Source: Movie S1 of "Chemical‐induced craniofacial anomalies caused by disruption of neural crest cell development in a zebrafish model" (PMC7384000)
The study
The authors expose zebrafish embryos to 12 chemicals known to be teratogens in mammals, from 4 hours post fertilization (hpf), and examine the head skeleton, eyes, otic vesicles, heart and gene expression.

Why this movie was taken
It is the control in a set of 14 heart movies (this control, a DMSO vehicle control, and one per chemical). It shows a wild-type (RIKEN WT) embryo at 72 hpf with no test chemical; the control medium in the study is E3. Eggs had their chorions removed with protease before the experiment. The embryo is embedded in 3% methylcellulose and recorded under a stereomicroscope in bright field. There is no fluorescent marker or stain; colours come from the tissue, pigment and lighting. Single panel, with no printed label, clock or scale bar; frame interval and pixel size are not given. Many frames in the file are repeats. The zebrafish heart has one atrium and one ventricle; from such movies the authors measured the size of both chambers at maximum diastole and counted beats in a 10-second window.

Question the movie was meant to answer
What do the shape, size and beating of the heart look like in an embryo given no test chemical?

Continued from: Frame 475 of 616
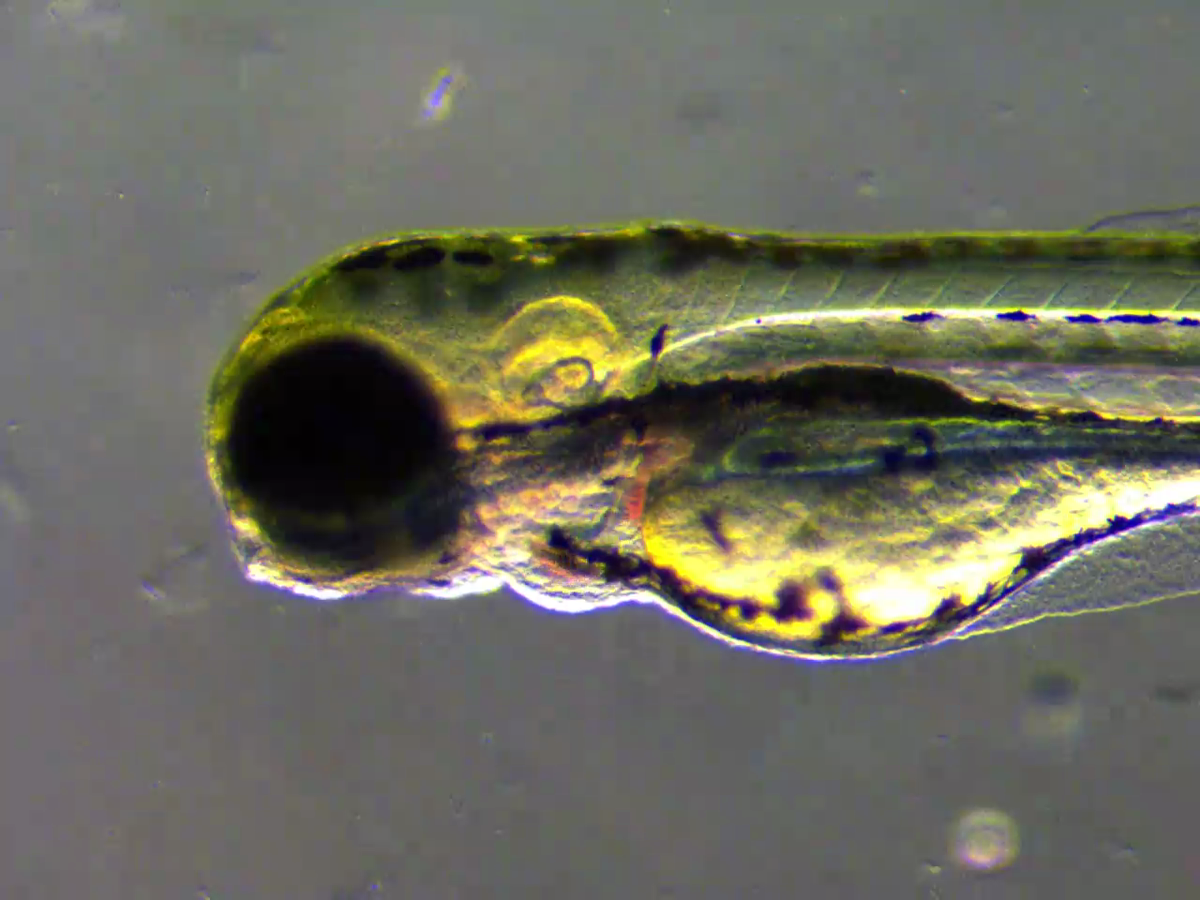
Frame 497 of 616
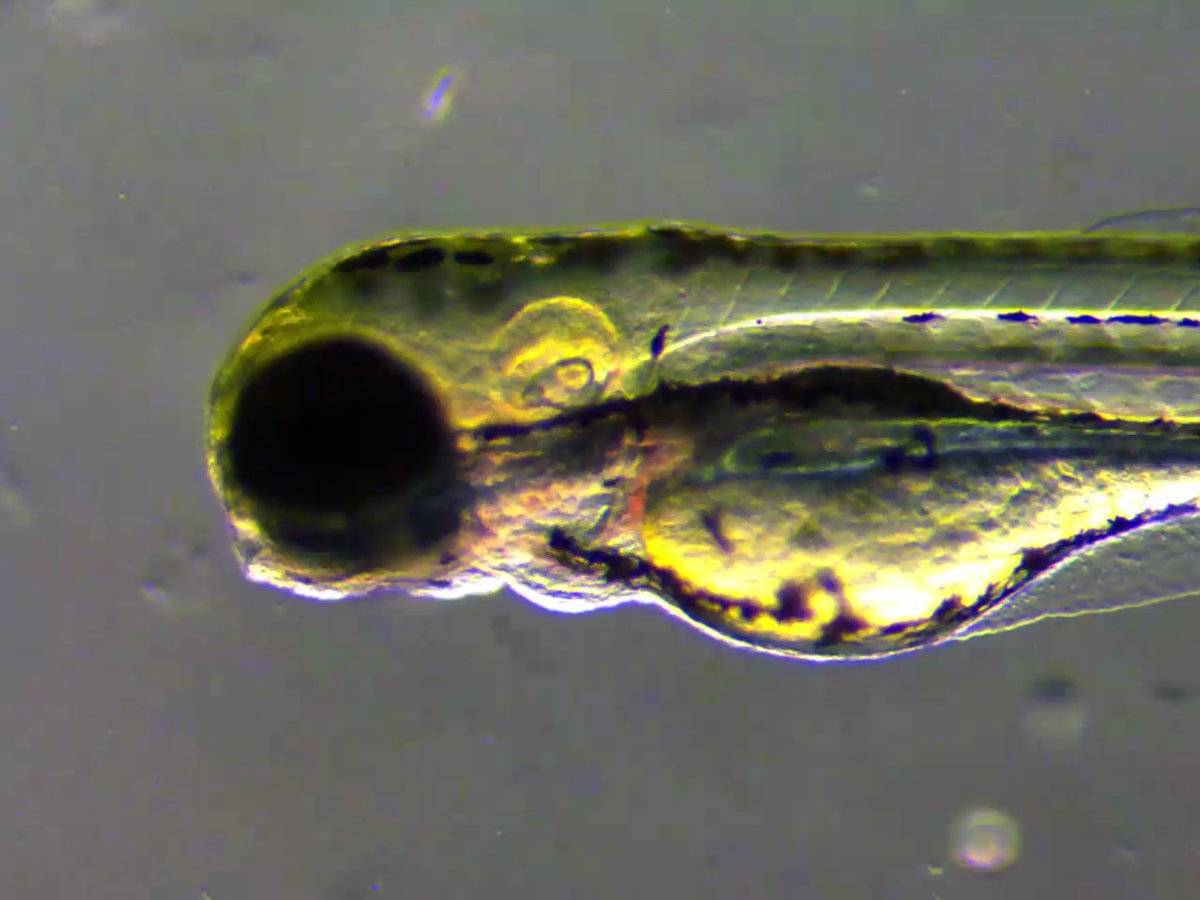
The heart completes another atrioventricular cycle, and the ventricle is then ejecting again as the atrium starts to refill. From the filled state of the previous frame, the presumed ventricle pales while venous blood widens the strip at the yolk and spreads to the pericardial pigment. The strip then thins beside the yolk while blood remains forward, the inflow-first state seen in earlier beats, and the ventricular patch briefly reddens. By the current frame it has mostly faded, while tissue in front of the pigment, probably the outflow tract, is tinted.

The ventricle clears in a small part of the cycle, whereas the atrium takes much longer to fill. A muscular ventricle squeezing against arterial pressure probably explains the fast phase, and low-pressure venous return the slow one. In other zebrafish, the ventricular wall begins forming inner muscle ridges, trabeculae, around this age, but they cannot be resolved here.

Filled ventricle to filled ventricle takes roughly 18 frames; without a frame interval, that gives no rate in beats per minute. The pericardium remains snug.

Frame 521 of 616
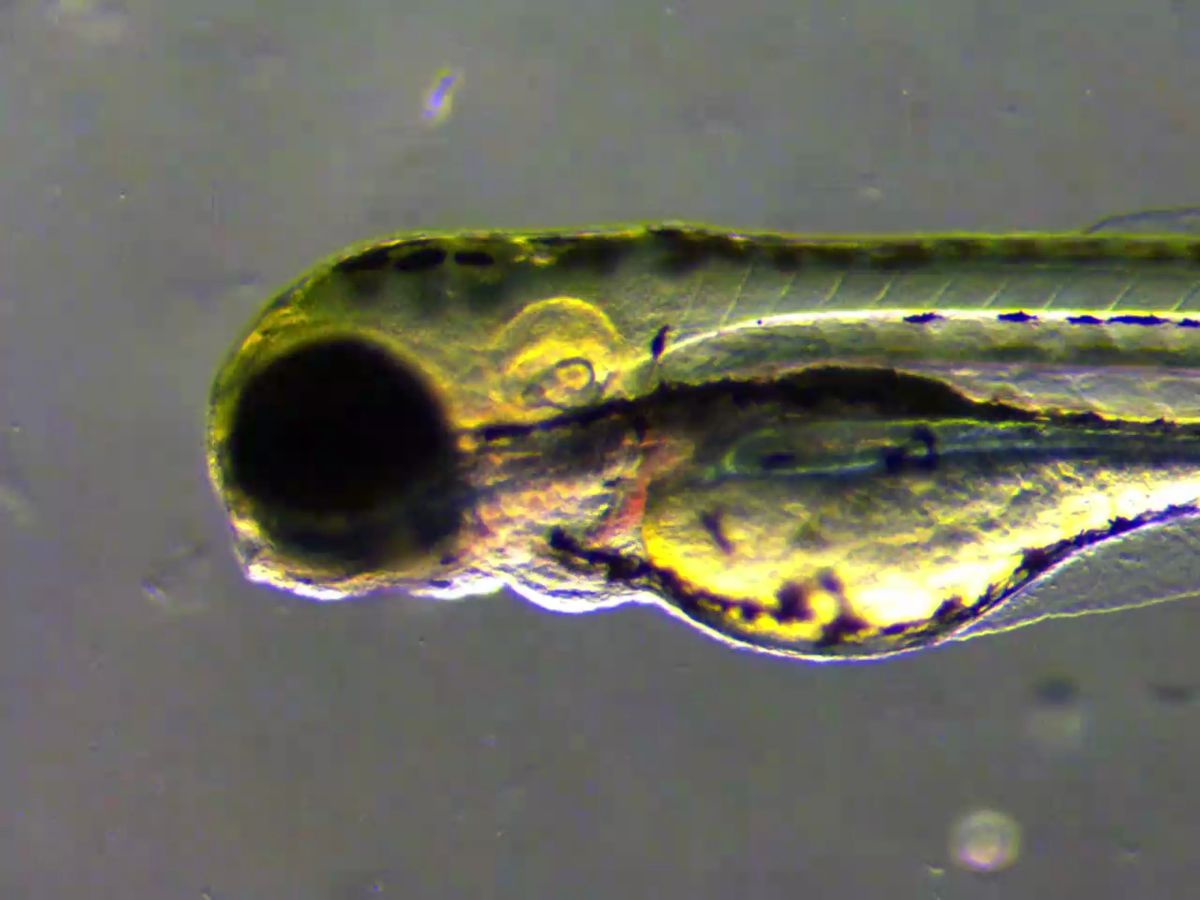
The heart completes another atrioventricular cycle and ends near atrial maximum diastole, with the ventricle emptied, so the wider atrium than in the previous frame is again beat phase. Venous blood spreads from the compact strip at the yolk to the pericardial pigment, and the strip then thins beside the yolk while blood remains forward. This inflow-first state coincides with the first tint in the pigment gap and beneath it. Blood therefore seems to be entering the ventricle while the forward atrium is still emptying, as expected if the atrioventricular canal is open during the contraction wave; overlap of the chambers in side view could look similar.

The ventricular patch then reddens fully and clears as the atrium refills to about its earlier extent. Matching stages of atrial filling are roughly 19 to 20 frames apart, compatible with the earlier 18 given the coarse sampling, so pacemaker timing looks steady. The pericardium remains snug.

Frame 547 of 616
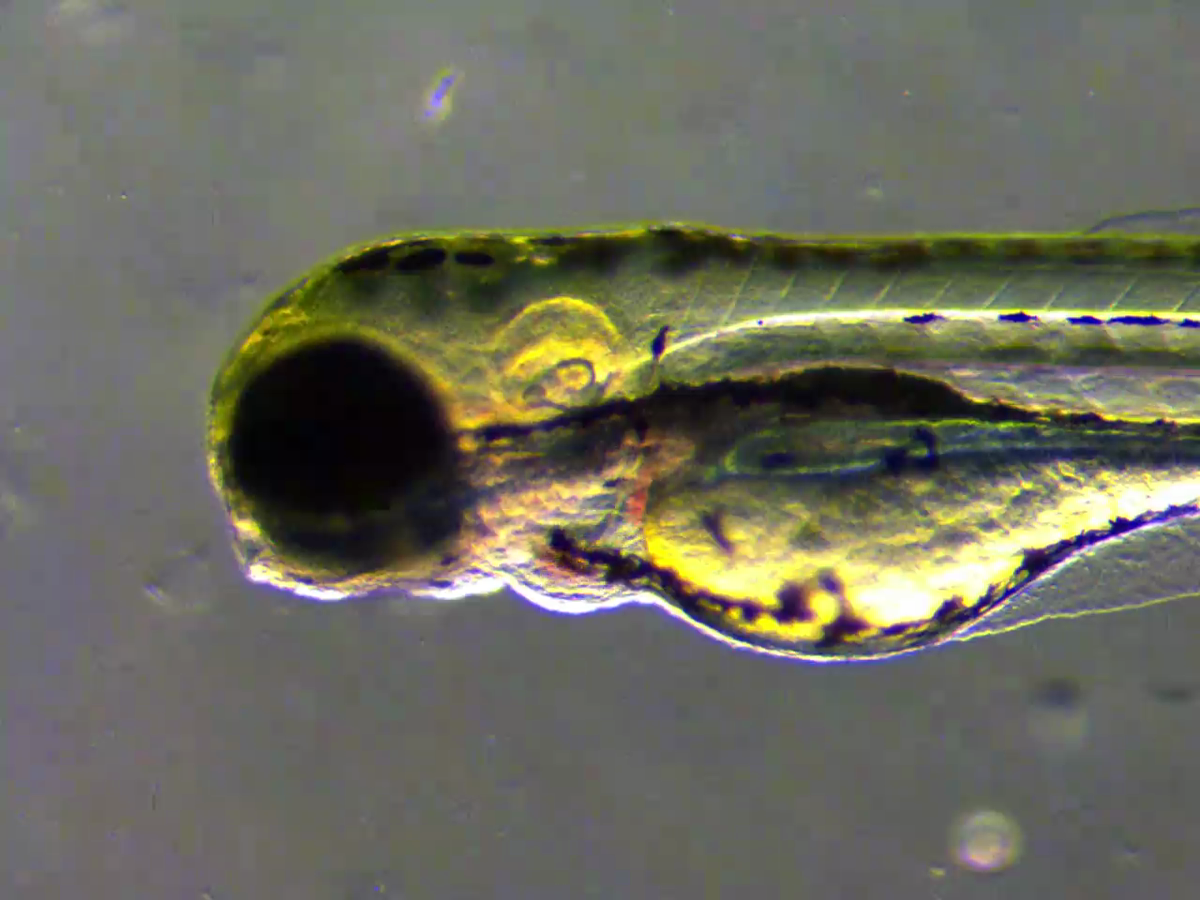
The heart empties its atrium twice in this interval, each time filling the ventricle, and ends with the atrium contracted and the ventricle probably near maximum diastole, the reverse of the previous frame. In the first beat the distended atrium thins beside the yolk, then retracts to a compact strip as the presumed ventricle reddens beneath the pericardial pigment. That tint fades as venous blood widens the strip and spreads forward. The strip then thins again while blood remains at the pigment and in its gap, another inflow-first emptying, before the ventricular patch returns.

The ventricular patch is similarly strong at its height in both beats, once the coarse sampling is allowed for, so there is no sign of a changing stroke volume. The two atrial emptyings are roughly 19 to 20 frames apart, close to the earlier intervals, which supports steady pacemaker timing and one-to-one conduction. The pericardium shows no new swelling.

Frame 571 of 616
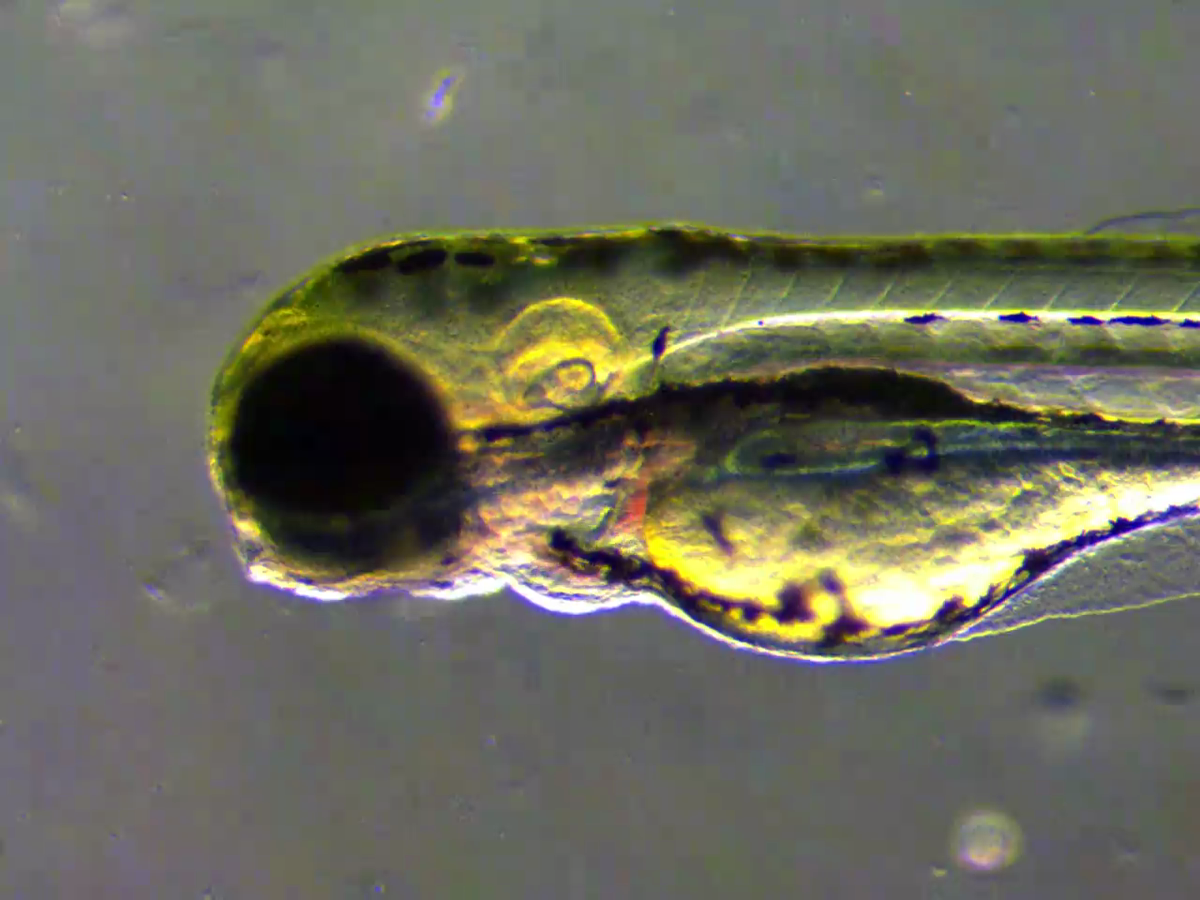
The heart completes one more atrioventricular cycle and is starting the next, with the atrium refilling and the ventricle partway through ejection. From the filled-ventricle state of the previous frame, the atrial strip widens while the ventricular patch is still tinted, and at the same time tint spreads into the tissue in front of the pigment; atrial filling and ejection again begin together. The patch then pales as blood spreads to the pericardial pigment. Next the strip thins beside the yolk while blood lies in the gap among the pigment cells, repeating the inflow-first emptying, and the ventricle reddens and starts to clear again.

A pale wedge lies in front of the contracted atrium and narrows as the atrium distends. It is probably clear pericardial fluid, possibly with some atrial wall, moving as the chambers exchange volume; this would help explain the steady pericardial outline. A little such fluid is normal and is not oedema.

Matching partly filled atrial states are roughly 18 frames apart, within the earlier range, so pacemaker timing still looks steady.

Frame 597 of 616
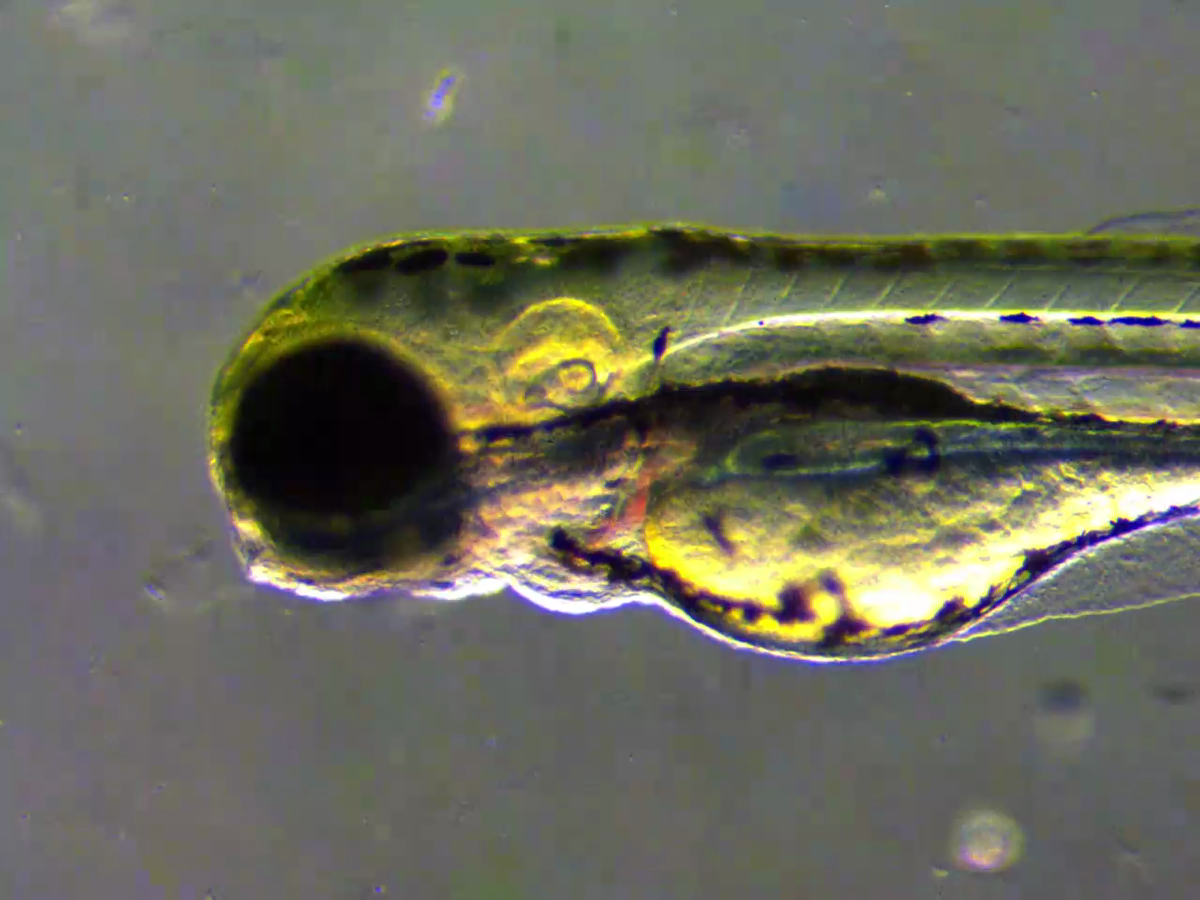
The heart completes one more atrioventricular cycle and ends with the atrium close to maximum diastole, further filled than in the previous frame, and the ventricle largely emptied. Venous blood first spreads forward to the pericardial pigment; the strip then thins beside the yolk while blood remains forward, and the atrium collapses to a compact strip as the presumed ventricle reddens beneath the pigment. This beat therefore again supports a contraction wave from the inflow. The ventricular tint persists as the strip begins to widen, then pales as blood again reaches the pigment.

Similar distended states are roughly 18 frames apart, matching earlier cycles and again suggesting a steady pacemaker. Emptying takes about a quarter to a third of this cycle and refilling most of the rest, as in earlier beats.

As a control, this embryo shows a regular, apparently one-to-one beat and a snug pericardium, but ventricular size stays uncertain behind the pigment.

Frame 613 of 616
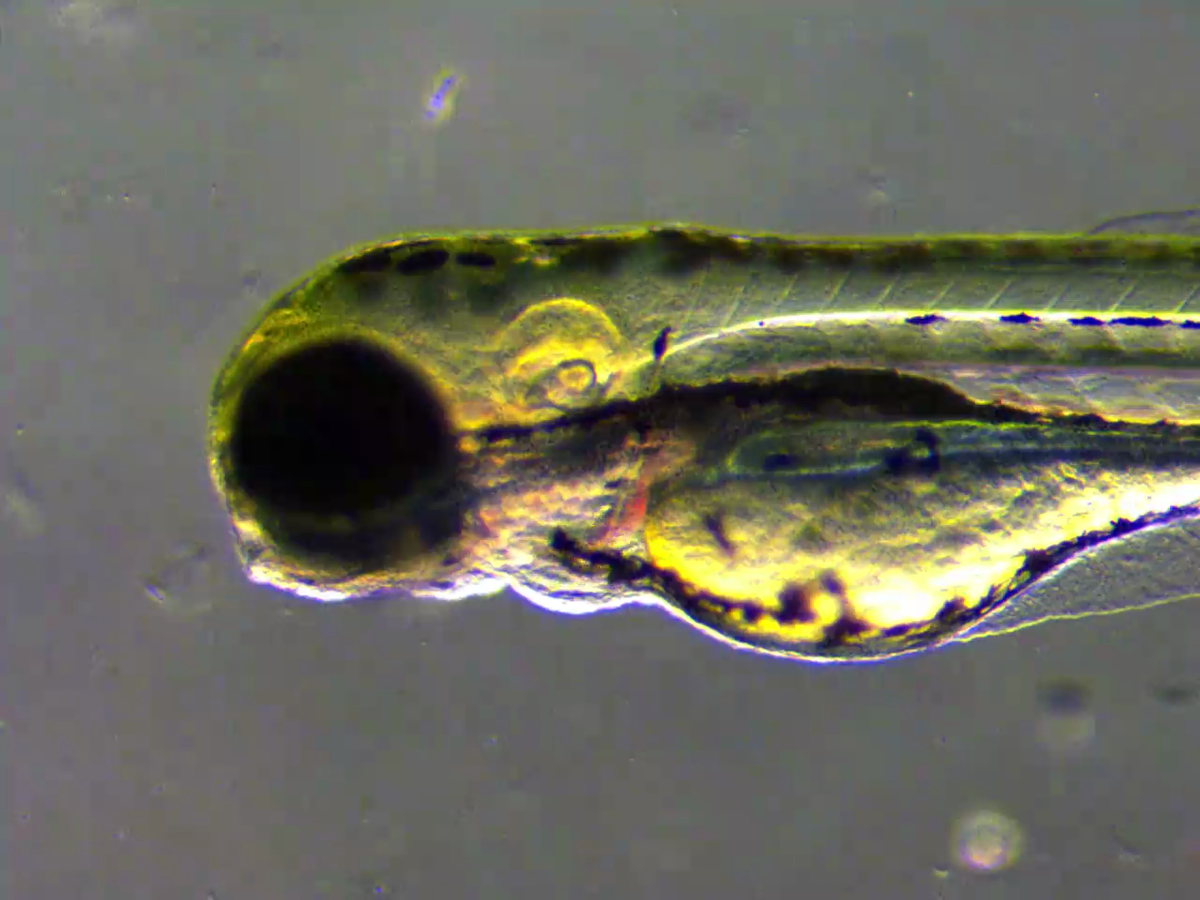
The heart completes one last atrial emptying and ventricular ejection and returns almost to where it began, with the atrium near maximum diastole and the ventricle emptied. The atrial strip first thins beside the yolk while blood remains forward at the pericardial pigment, with a trace already beneath it. This clear inflow-first state again favours a contraction wave running towards the atrioventricular canal, though twisting remains possible. The presumed ventricle then reddens while the atrium is compact, stays tinted as the strip begins to widen, and pales as blood spreads forward again.

A greyish gap opens in front of the contracted atrium and closes as the atrium refills, which supports the earlier idea that pericardial fluid shifts as the chambers exchange volume.

The 16 frames shown fall slightly short of a full cycle; matching filling stages are about 18 frames apart, within the earlier range. This control therefore ends with steady pacemaking, apparent one-to-one conduction and no developing oedema, although chamber borders and beats per minute cannot be read reliably here.

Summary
The zebrafish heart moves blood in series: venous return distends the atrium, atrial contraction loads the ventricle, and the ventricle ejects while the atrium refills. Haemoglobin made this visible. Blood widened a strip against the front of the yolk, spread forward to the pericardial pigment, then left as a patch beneath that pigment, presumably the ventricle, reddened. As that patch faded, tint moved to tissue in front of it, probably the outflow tract, and then faintly towards the throat.

This sequence recurred throughout frames 1–613, with the atrium contracted at frames 1, 251, 475 and 547, early in refilling at 271 and 497, and near full at 61, 371 and 613. Over 30 consecutive cycles the interval averaged 18.6 frames (standard deviation 1.3, much of it probably from repeated images), which suggests steady pacemaking. All 32 atrial emptyings were matched by ventricular filling. Distension returned to a similar extent without progressive enlargement. The pericardial outline moved by less than 1% of the eye's diameter. The kymograph crosses the yolk, not the heart: its slow shift reflects whole-embryo drift.

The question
The movie answers partly. An unexposed embryo has a compact heart in a close-fitting pericardium, with regular beats and chambers that fill alternately and apparently one to one. Frames 371 and 613 show the atrium near maximum diastole, and 251 and 547 show it contracted with the ventricle filled. The steady outline argues against oedema; the valproic-acid movie of the same set shows what a swollen sac looks like.

Chamber size is not answered: the ventricle's border lies behind pigment, the atrium is outlined mainly by its blood, and there is no scale. Rate needs a frame interval. Only if the clip spans the authors' 10-second window would its roughly 33 beats mean about 200 per minute, somewhat above the 120–180 often quoted (PMC8533103). The vehicle-control movie cycles about every 21 frames, similar if its interval is the same. Left-right looping and valve competence are not visible, and one embryo cannot show normal variation.

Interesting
First, the atrium emptied beside the yolk before its forward part in 29 of 32 contractions (frames 43, 285, 415, 489 and 601, for example). This could be a contraction wave from the venous inflow that limits reflux. I am confident of the order, but less of its cause, since twisting, or a separate contraction of the venous inflow, could mimic it. High-speed calcium and wall imaging would separate these.

Second, the presumed ventricle stayed pale while the atrium filled and reddened only when it contracted, so atrial contraction probably supplies most ventricular filling. Confidence is moderate, because pigment could hide passive inflow. Doppler or red-cell tracking in pigment-free embryos would test this.

Third, atrial refilling began as tint moved forward from the ventricle (frames 345 and 551), yet the forward atrium kept filling after the ventricle had paled. Ventricular suction may help at the start, with venous pressure doing the rest, while a greyish gap ahead of the contracted atrium suggests that pericardial fluid shifts around the chambers. Confidence is low to moderate, with only about six distinct images per beat. Light-sheet volume imaging, with pericardial fluid labelled, could test both ideas.

